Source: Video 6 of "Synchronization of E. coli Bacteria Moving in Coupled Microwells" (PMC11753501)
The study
The authors trap single swimming E. coli cells (delta CheA strain, described as "smooth sailing") in shallow PDMS microcavities about 2.5 µm deep, track their movement in cavities of different sizes, and also examine pairs of cells in neighbouring cavities with or without a connecting channel.

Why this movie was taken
It belongs to the part on confinement size, where cavities of 5 to 30 µm diameter are compared. It shows one large circular cavity, 25 µm across, described as holding a single E. coli cell; the paper does not identify the other objects in view. Single panel, greyscale transmitted light (the text says phase contrast, the methods say bright-field), 100× oil objective, 30 °C. There is no fluorescent marker. Recordings were typically taken at one frame per 0.23 s; the interval for this file is not stated and no clock is printed. Scale bar 5 µm.

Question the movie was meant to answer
How does a cell move inside a large cavity, what paths does it take and in which parts of the cavity, and does this change over time?

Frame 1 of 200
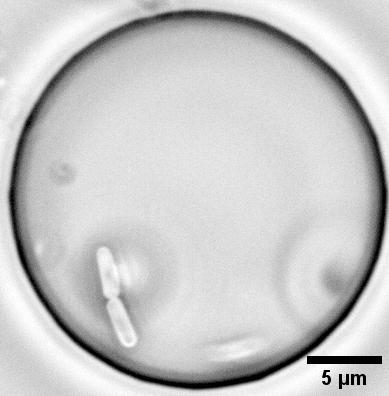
The system is an E. coli cell enclosed in a shallow chamber, where its own propulsion meets the walls. Rotary motors driven by proton flow turn helical flagella, which bundle behind the body and push it forward. CheA normally phosphorylates CheY, which makes motors switch to clockwise rotation and the cell tumble. Without CheA the motors should keep turning counterclockwise, so the cell runs smoothly and any turn must come mainly from surfaces, flow or Brownian rotation. The cavity is 25 µm wide but only about 2.5 µm deep, so a swimmer always has floor and roof close by, while the side wall can be many body lengths away. The test is whether it follows that wall or crosses the interior.

At the start, the clearest cell body is a sharply focused rod about 7 µm long, lying near the side wall with one end close to it. A narrow waist divides it into two similar halves, so it is probably a late predivisional cell or two unseparated daughters. A blurred, elongated object about 3–4 µm long lies along the wall nearby and could be a second, out-of-focus cell; the blurred spot with rings may be debris or a cavity defect. Flagella are not resolved, and one frame cannot show which object swims.

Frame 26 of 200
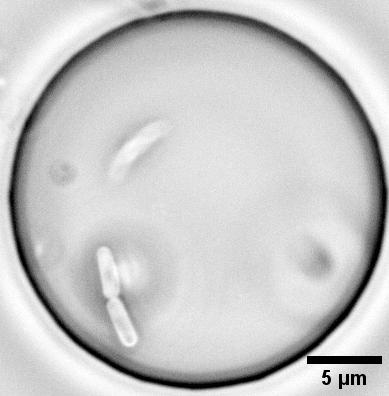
The blurred rod is the swimmer. It leaves the side wall within a few frames and circles clockwise through the interior, making more than two full loops. Its rotating bundle carries it about 3.2 µm per frame, or 14 µm/s at the typical 0.23 s, while its heading turns about 35° per frame, so each loop takes about 10 frames and is about 10 µm across. Once off the wall it stays about 2–8.5 µm from the cavity centre, and its body bows along the arc. Near a solid surface, counter-rotation of body and bundle makes E. coli circle, clockwise when seen from the liquid side (PMC4438609, PMC13078776), so floor or roof torque is probably the cause. The constant sense suggests it stays near one of the two surfaces, but the image orientation does not say which.

The waisted rod does not move, even when the swimmer passes close beside it, and is probably stuck or non-motile; its halves do not separate. The dark ringed spot near the opposite wall shifts and changes shape, so it is not a fixed defect; it may be a loosely held or tethered cell out of focus.

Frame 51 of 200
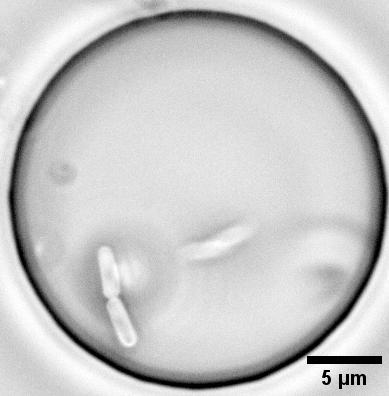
The swimmer keeps circling clockwise in the interior and does not reach the side wall. Its body lies along the arc as it makes about two and a half more loops, each about 10 µm across and 10 frames long, so it is probably still held near floor or roof, where hydrodynamic torque bends its run into circles small enough to fit inside this cavity. The circles drift: the cell passes within 1 µm of the cavity centre on one loop and reaches about 8.5 µm from it on another, still about 4 µm from the wall. Its speed stays near 14 µm/s at the typical frame rate, so propulsion is steady. Its changing bend, sometimes almost kinked, may reflect body wobble against the bundle or a constricting midcell.

The dark ringed object shifts to the wall and partly back, changing orientation even when the swimmer is distant. That favours a tethered, motor-driven cell over drag by the swimmer's flow, but does not prove it. The waisted rod remains stuck.

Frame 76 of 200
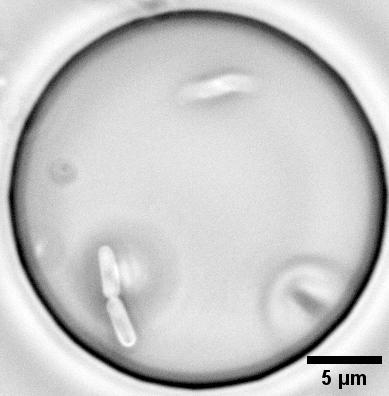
The swimmer is still held in surface-bent clockwise circles, but the loops now wander across more of the cavity. It makes about two and a half turns, each about 10 µm across and 10 frames long, at about 14 µm/s at the typical frame rate. Circling this tight suggests that torque from one surface dominates, since equal drag from floor and roof should largely cancel.

Its distance from the centre ranges from less than 1 µm to about 10 µm. At its outermost it lies nearly parallel to the side wall, its middle about 2.5 µm away, but turns inward within a frame or two, so the wall has not captured it.

The dark object presses against the wall, then comes away, looking first compact, then like a short rod. That fits a cell tilting out of focus; motor activity, Brownian motion or passing flow could move it. The waisted rod holds its place and does not separate.

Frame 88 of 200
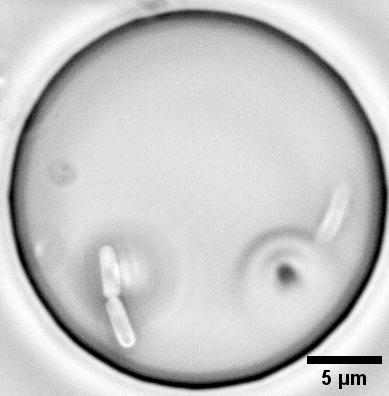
The swimmer completes one more clockwise loop and part of another. Its body swings about 40° per frame, so a turn takes about 9 frames and is nearly 10 µm across, at about 14–15 µm/s at the typical frame rate. The sense has not changed, which suggests the cell stays near one surface, since moving between floor and roof should reverse it.

The loop is off-centre, taking the cell from about 1 to 9.5 µm from the cavity centre. Twice it skims past the side wall, about 3 µm away, without capture.

The dark object alternates between rod and compact spot while moving about 2.5 µm inward, partly while the swimmer is away. This weakens my short-tether idea; a freely drifting or weakly motile cell, nudged by Brownian motion and flow, fits better. The waisted rod remains in place, undivided.

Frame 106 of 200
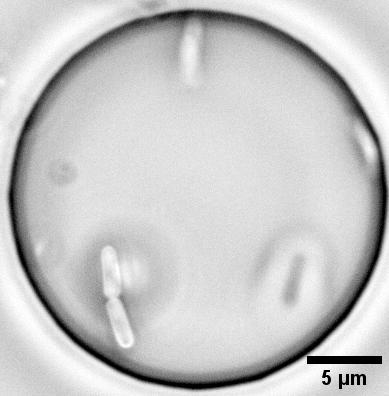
A second swimmer enters the cavity, meets the circling cell, and both end at the side wall. The circler first completes about one more clockwise loop, crossing over or under the dark rod near frame 99 without displacing it much. At frame 101 a blurred cell straddles the opposite stretch of wall; by frame 102 it lies wholly inside, about 7 µm from the circler, and runs inward at 15–19 µm/s at the typical frame rate. At frame 103 the two touch or overlap at one end, forming a V, and a frame later they have separated along the headings they already had. The V is therefore a crossing of two separate cells, not daughters parting.

The circler turns less sharply just after the encounter, about 17° in one frame instead of nearly 40°, and its arc carries it to the side wall, where by frame 106 it lies along the curve. Contact or the other cell's flow may have deflected it, although its loop was already off-centre. The entrant bends clockwise and meets the wall end-on.

The dark rod swings round as the pair separates. The waisted rod stays in place, but its inner half has swung about 5° since mid-movie circling began.

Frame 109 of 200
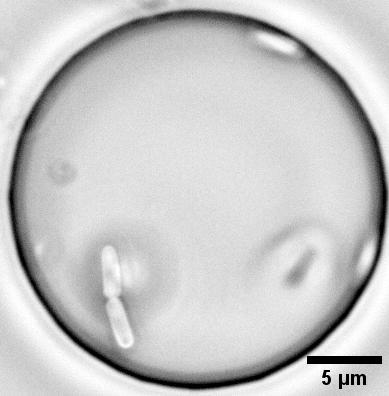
Both bright rods now follow the side wall: the former circler, already aligned, and the entrant. The entrant keeps pushing after meeting the wall end-on; contact at its front probably lets thrust swing the body round, and within two frames it lies along the wall and slides away. Both travel clockwise about 2.1–2.5 µm per frame, or 9–11 µm/s at the typical 0.23 s. The circler swam at 14–15 µm/s in the interior, so it is about a quarter slower along the side wall, where drag is higher; elsewhere E. coli tracked from open fluid onto a flat wall slowed by about 20% (PMC7214458).

This direction keeps the wall on each cell's left, whereas the earlier tight clockwise loops would steer it inward. Wall alignment must therefore outweigh that steering, or the floor/roof torque has weakened, perhaps nearer mid-depth.

Both bodies measure about 3 µm long in this position.

The dark rod turns about 25° as one swimmer approaches, consistent with flow or Brownian rotation. The waisted rod stays in place.

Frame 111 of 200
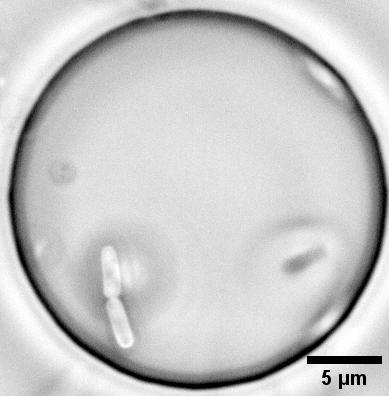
Both swimmers stay on the side wall and keep running clockwise. On a concave wall, a straight-swimming cell's thrust keeps driving its front outward, so contact must turn it continuously. Here each cell turns about 10–12° per frame, just enough to follow the curve. The loops seen earlier turned nearly 40° per frame in the same sense, which should peel a cell inward almost at once, so floor or roof torque is probably weak or well balanced for these cells now, or overcome by the wall.

The trailing cell, the entrant, covers about 4 µm and the leading one, the former circler, about 5 µm, or roughly 9 and 11 µm/s at the typical frame rate.

The dark rod turns about 30° clockwise as the leading cell passes some 4 µm away, a sense that could fit dragged fluid, though weak motility or Brownian rotation remains possible. Blurred streaks now appear just outside the wall near the waisted rod, probably another cell moving in fluid beyond the cavity outline. The waisted rod stays in place.

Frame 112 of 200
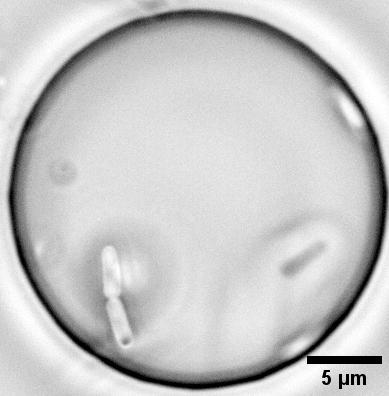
A third swimmer is entering the cavity. At the wall-side pole of the waisted rod a blurred bright body now spans the wall outline, where streaks lay outside one frame earlier. The cell is therefore crossing the line of the wall and passing under or over that pole, which briefly darkens. A sealed side wall would block this, so there is probably fluid, or a gap, above or below the wall.

Both wall-runners remain held against the side wall and keep running clockwise, now at nearly the same speed. Each advances about 2.5 µm in this one frame, or 11 µm/s at the typical frame rate, turning about 10–12° with the curve, so thrust against the concave wall still steers them steadily. Their separation stays near a quarter of the circumference, about 18 µm of arc.

The dark rod turns back about 10°, counterclockwise, and its two ends look more alike, so it probably lies flatter. The leading swimmer is moving away by then, which weakens my dragged-fluid idea; Brownian rotation alone could turn a cell this size that far in a quarter of a second.

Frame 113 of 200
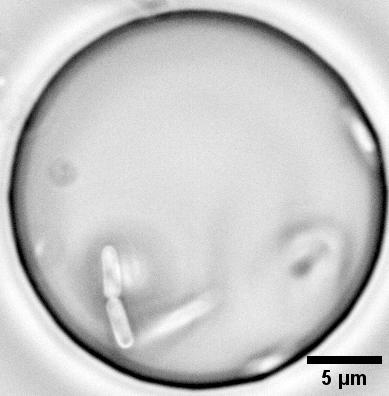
The third swimmer is now inside the cavity with the two wall-runners. It is a rod about 5 µm long, slightly lengthened by blur, lying in the interior with its rear beside the waisted rod's pole. One frame earlier it straddled the wall there, so it has come in from outside, advancing about 4 µm along its own axis, or 17 µm/s at the typical frame rate. The dark spot on the waisted rod's pole has gone with it. It passed the side wall without being turned along it, so it probably swims above or below the wall-runners' depth, or entered through a gap. It is not the earlier circler, which is the leading wall-runner.

Both wall-runners continue clockwise, each turning about 10° and keeping their quarter-circumference spacing, so wall guidance is undisturbed. The dark rod becomes darker at one end and fainter at the other, probably tilting through the chamber depth.

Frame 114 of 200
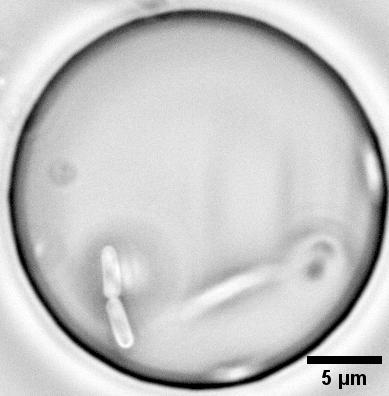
The newcomer is a motile cell crossing the cavity. Its bundle drives it about 4 µm away from the waisted rod in one frame, almost along its own long axis. That is roughly 18 µm/s at the typical frame rate, faster than the circler's 14–15 µm/s, although blur makes its ends uncertain. Its body bows slightly clockwise, the sense of the earlier loops, so floor or roof torque may be bending this run; one step cannot establish a circle.

A broad set of faint dark streaks also stretches across the interior ahead of it and has been advancing from the near wall for two or three frames. It is probably a fourth motile cell, well out of focus and so at another depth.

The dark rod turns about 25° counterclockwise as the newcomer approaches: its nearer, darker end shifts almost 1 µm away while its far end stays nearly put. A pusher drives fluid ahead of itself, so flow could explain this, though Brownian rotation remains possible.

Both wall-runners continue clockwise at about 10 µm/s, still guided by the wall. The waisted rod stays put as the newcomer leaves, so the two were probably not attached.

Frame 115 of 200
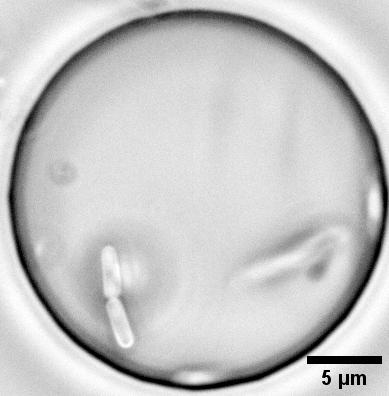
The newcomer runs nearly straight into the dark rod's neighbourhood instead of starting a loop. Its bundle drives it another 3.5–4 µm along its long axis, about 15–17 µm/s at the typical frame rate, while the rear body's heading changes by only a few degrees. A tight circler would have turned nearly 40° in this time, so my reading of its earlier bow as surface-driven clockwise turning now looks doubtful. Floor and roof torques may be nearly balanced on it near mid-depth, or it may be swimming in deeper fluid, farther from any surface; its passage across the wall line favours the second.

Its leading end now overlaps the dark rod's inner end and seems to bend slightly the other way, though the two cells' blurred outlines merge there and contact cannot be distinguished from passing at another depth. The dark rod's darker end moves by at most a few tenths of a micrometre, giving little sign of a strong push so far.

The faint out-of-focus cell keeps advancing across the interior. Both wall-runners continue clockwise at about 10 µm/s, still a quarter-circumference apart. The waisted rod remains stuck.

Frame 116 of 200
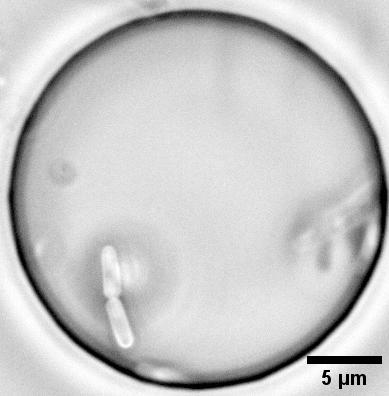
The newcomer has run past the dark rod and reached the side wall, so its straight run through the interior is ending at the boundary. Its bundle drives it roughly 4–5 µm in this frame, though its rear is hard to place among overlapping outlines. Its front has turned about 15–20° counterclockwise from the main body's previous heading, opposite to the earlier loops. A glancing contact, flow between the cells or a change in height could cause that, so the slight clockwise bend at its leading end did not become a turn.

It approaches obliquely, just behind a wall-runner. If contact aligns it from this angle, it would probably run counterclockwise, against the other two.

The dark rod appears shifted about 1 µm toward the wall and turned about 20° counterclockwise, which would fit being dragged or brushed, although the mixed outlines make this uncertain. Both wall-runners continue clockwise, about 8 and 10 µm/s at the typical frame rate; the waisted rod remains stuck.

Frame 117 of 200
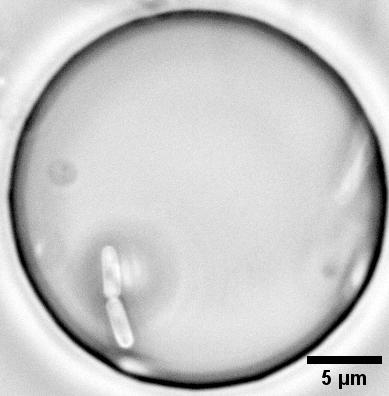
The wall is now redirecting the newcomer into a counterclockwise run, the direction its approach angle predicted and opposite to the other two swimmers. It stays close to the wall with its front nearest, while its heading swings about 40° to the left. Its front still advances about 3.5 µm, or 15 µm/s at the typical frame rate, so its bundle keeps pushing as contact or near-wall flow probably turns the body. About 40° of obliquity remains, so alignment is incomplete. Any rightward steering like that in the earlier loops would press it against the wall on its right rather than peel it away.

The dark rod becomes a faint compact spot about 1 µm from its previous centre, so it has probably tipped toward end-on, perhaps in the swimmers' flow.

Both wall-runners continue clockwise, at roughly 8 and 13 µm/s. One passes about 1 µm from the waisted rod's pole without shifting it, supporting firm attachment.

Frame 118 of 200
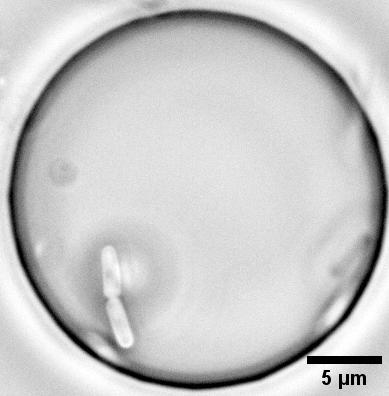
The newcomer is crossing the wall rather than sliding along it. Its rear is still a faint streak inside, but its front now lies outside the cavity outline. The cell has advanced about 2.5 µm and turned steeper, yet its axis is still roughly 25° off the wall's tangent. Its bundle is therefore still pushing, and contact has deflected it at most partly; it probably leaves at a depth where the side wall does not block it, as it seemed to enter.

Both wall-runners continue clockwise at about 9–12 µm/s at the typical frame rate, still a quarter-circumference apart. The same wall still guides these two cells, so depth probably decides whether it turns a swimmer. One squeezes between the waisted rod's pole and the wall, and the rod does not shift.

The dark rod is elongated again, with its outer end near the wall and its inner end within 1 µm of the earlier compact spot. It may have tipped flat, but that spot may also have been just its inner end, with the rest masked by the passing wall-runner, so my end-on tipping is less certain.

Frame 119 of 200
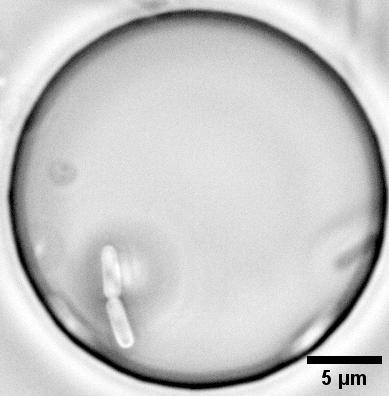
The newcomer has left the cavity. No part of it remains in the interior; a short remnant lies on or just beyond the wall outline about 3.5 µm farther along its path, which fits its earlier speed of about 15 µm/s at the typical frame rate. Broader streaks farther out probably belong to the fainter cell that crossed the interior at the same time. Two cells passing the wall line within a few frames indicates swimmable fluid beyond or beneath it, so this cavity does not fully isolate its occupants.

Both wall-runners continue clockwise, turning about 11–13° with the curve at roughly 10–12 µm/s at the typical frame rate. One has now passed through the gap beside the waisted rod without slowing visibly, and that rod stays put.

The dark rod turns about 15° clockwise and looks more evenly dark, so it probably lies flatter, with its outer end against the wall; Brownian rotation suffices.

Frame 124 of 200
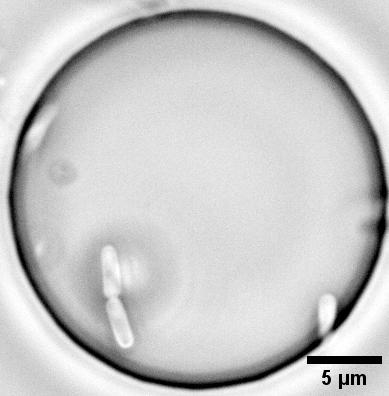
One wall-runner is stopped and turned back while the other keeps its guidance. The trailing cell, the entrant, slides clockwise less than 2 µm more, then stalls, shrinking to a compact bright spot for about two frames. A rod then extends about 2 µm back along the wall and pivots counterclockwise, standing at an angle with one end near the wall. Most likely its front was jammed, the cell tipped out of the image plane, and the body swung about the held end. Its motors should not switch without CheA, but smooth-swimming E. coli can still reverse when jammed: the bundle rolls from tail to head and pushes the body round within about a second (PMC7326100). That would fit here, though flagella are not resolved. What stopped it is not visible; the other cell passed the same place freely.

The leading cell, the former circler, continues clockwise at about 12 µm/s at the typical frame rate.

The dark rod creeps counterclockwise to the wall and shortens into a stub, probably slipping partly into or beneath the edge. The waisted rod stays in place.

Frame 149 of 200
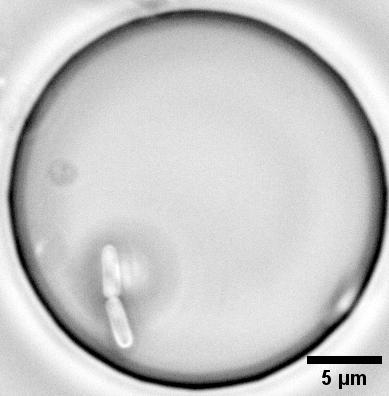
The former circler is knocked off the wall, makes one tight loop and rejoins it, while its two neighbours disappear at the wall. The turned-back entrant runs counterclockwise along the wall at 11–14 µm/s after leaving its stall at frame 127, passes the dark rod's site and is last seen at frame 129, probably slipping beneath the wall. The dark rod sinks into the edge at the same time, and by about frame 138 a dark rod-like body lies just outside there, so it has probably squeezed out.

Meanwhile the former circler finishes a lap of the wall, about 29 frames or 6.6 s at the typical frame rate, at 11 µm/s. At frames 135–136 it reaches the lodged dark rod, which it had not met there a lap earlier, and turns sharply inward; the obstacle probably deflected it. Away from the wall it regains 14 µm/s and turns about 40° per frame clockwise, as in its first loops, so floor or roof torque takes over at once. It curves back, meets the wall nearly end-on at frames 141–142, realigns clockwise and slides at about 10 µm/s. The waisted rod stays in place.

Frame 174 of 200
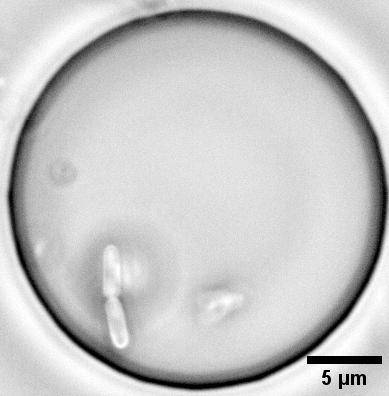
The swimmer leaves the side wall again at about frame 151, this time with no visible obstacle, and surface-bent circling takes over. Within four frames it is more than 4 µm inside the wall, then makes nearly two clockwise turns through the interior, its body tangent to the path. It turns about 32° per frame, so a loop takes about 11 frames and is about 12 µm across, at 14 µm/s at the typical frame rate. Its position can be followed without a break from the first loops, so this is the same cell with the same speed but a gentler curve, perhaps because it runs farther from floor or roof. Reaching almost 9 µm from the centre, it turns inward without capture. Wall following and circling are thus alternating states of one swimmer.

The swimmer finally looks short, patchy and blurred and slows, probably tilting or wobbling.

The waisted rod's wall-side half has pivoted about 4° and the other half about 2° in the same sense, so the rod is held but yields slowly; "stuck" was too simple. The dark rod's site stays empty.

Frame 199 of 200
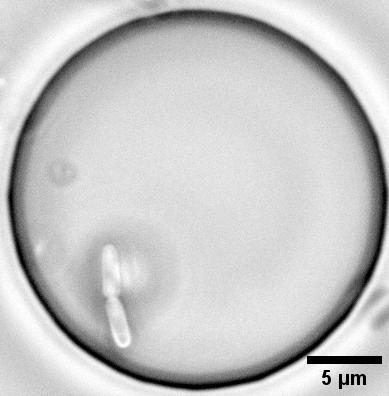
The swimmer followed since the start runs into the waisted rod, changes from circling to a nearly straight run, and leaves over the wall. It slows to about 2 µm per frame while tilted or distorted, meets the waisted rod near its waist at frame 177, and is turned about a quarter turn clockwise along its flank. It then runs almost straight at about 16 µm/s at the typical frame rate. Propulsion has recovered but curvature has faded, so it probably moved away from floor or roof. It reaches the wall nose-first at frame 182, and only its rear is visible at frame 183; a rod-like shadow then lies just outside.

The shadow slides clockwise past the wall, and a wavy rod comes in there at frame 187, so this may be the same cell returning. It crosses the interior at about 20 µm/s and is gone past the far wall by frame 193. A fainter cell crosses from wall to wall in frames 185–190, on a straight path the wall does not bend. The wall line is therefore no barrier to swimmers at some depths.

From frame 193 the interior holds no swimmer, while dark elongated bodies gather outside. The waisted rod stays undivided and in place.

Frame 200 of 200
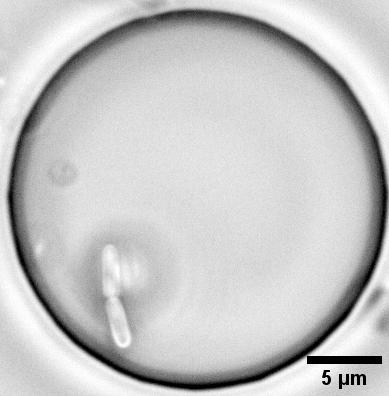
The cavity's interior has held no visible swimmer for several frames, so it ends with only the waisted rod recognisable, still attached and undivided. A chamber about 2.5 µm deep should leave even a defocused cell as some blur, and swimmers were seen passing the wall line shortly before, so the missing cells have most likely left the cavity rather than changed depth inside it.

The two dark bodies outside shift by only about 0.2–0.3 µm, while a cell running at 14 µm/s would cover about 3 µm at the typical frame rate. Both look more compact, and the one nearer the wall also looks darker, so they are probably tilting, wobbling or slightly changing height. They could be held cells or cells pushing against a surface.

Across the movie, one cell alternated between clockwise circling, temporary wall following and a final straight run, while other cells passed through and at least one joined it on the wall.

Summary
Flagellar motors drive E. coli forward. Without CheA the cells should not tumble, so surfaces and collisions do most of the steering. If frames are 0.23 s apart, the movie lasts about 46 s. One swimmer can be followed from frame 1 to frame 183 (42 s). Until about frame 104 (24 s) it circled clockwise through the interior in loops about 10 µm across, each taking 9–10 frames, at about 14 µm/s; floor or roof torque is the likely cause. A second cell entered at frame 101 and crossed it at frame 103, and both then slid clockwise along the side wall. The first cell made one lap in about 6.6 s at 11 µm/s, was turned inward at frame 136 beside a rod lodged at the wall, made one tight loop, followed the wall again in frames 142–150, then circled in loops about 12 µm across until about frame 173 (40 s). After contact with a waisted rod it ran nearly straight to the wall and left. Other cells crossed the wall line in both directions. By frame 193 no swimmer was visible inside. The waisted rod stayed in place without separating, though both halves pivoted slightly.

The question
The movie answers this well for one cell. In a 25 µm cavity it uses both the interior and the boundary. It circles clockwise, from less than 1 to about 10 µm from the centre (frames 3–104, 137–141, 152–173), or follows the side wall clockwise (106–135, 142–150), where it is about a quarter slower. The pattern changes and reverts, and the wall aligns the cell without holding it. Its identity is least certain where it overlaps the dark rod (frame 99) and the second cell (frame 103), but body axis and step length favour one continuous path. The cell is not alone: at least three others swim through, and two changes of state coincide with contacts. Swimming height is not measured, so why torque wins at one time and the wall at another stays open.

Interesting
1. One cell, two alternating states. Wall capture at frame 105 follows a crossing with another swimmer, and the first release at frame 136 happens beside an obstacle, but the second, at frame 151, has no visible trigger. I am confident in the switching, less in the triggers. Truly single-cell recordings, with three-dimensional tracking in cavities of several depths, would separate collisions from spontaneous changes in height.

2. The wall line leaks. Cells enter at frames 101 and 112 and leave at 118–119 and 183, and out-of-focus cells cross straight over at up to about 20 µm/s or more. A fluid layer beyond the cavity, or a gap at the wall, is likely; which one is unknown. Tracer dye and a focus series would show it.

3. A turn-back without motor switching. The second wall-runner stalls at frames 121–122, pivots, and runs back the other way along the wall by frame 127. Jammed smooth swimmers are known to reverse as the bundle rolls to the other end (PMC7326100); that is a good guess here, and labelled flagella would test it.

4. A flexible attached rod. Its inner half swings about 8° and its wall-side half several degrees over the movie. It could be a late division constriction with slowly yielding adhesion; I am moderately confident in the pivoting, less in its cause. Labelled FtsZ and membrane, followed for tens of minutes, would show whether it divides.

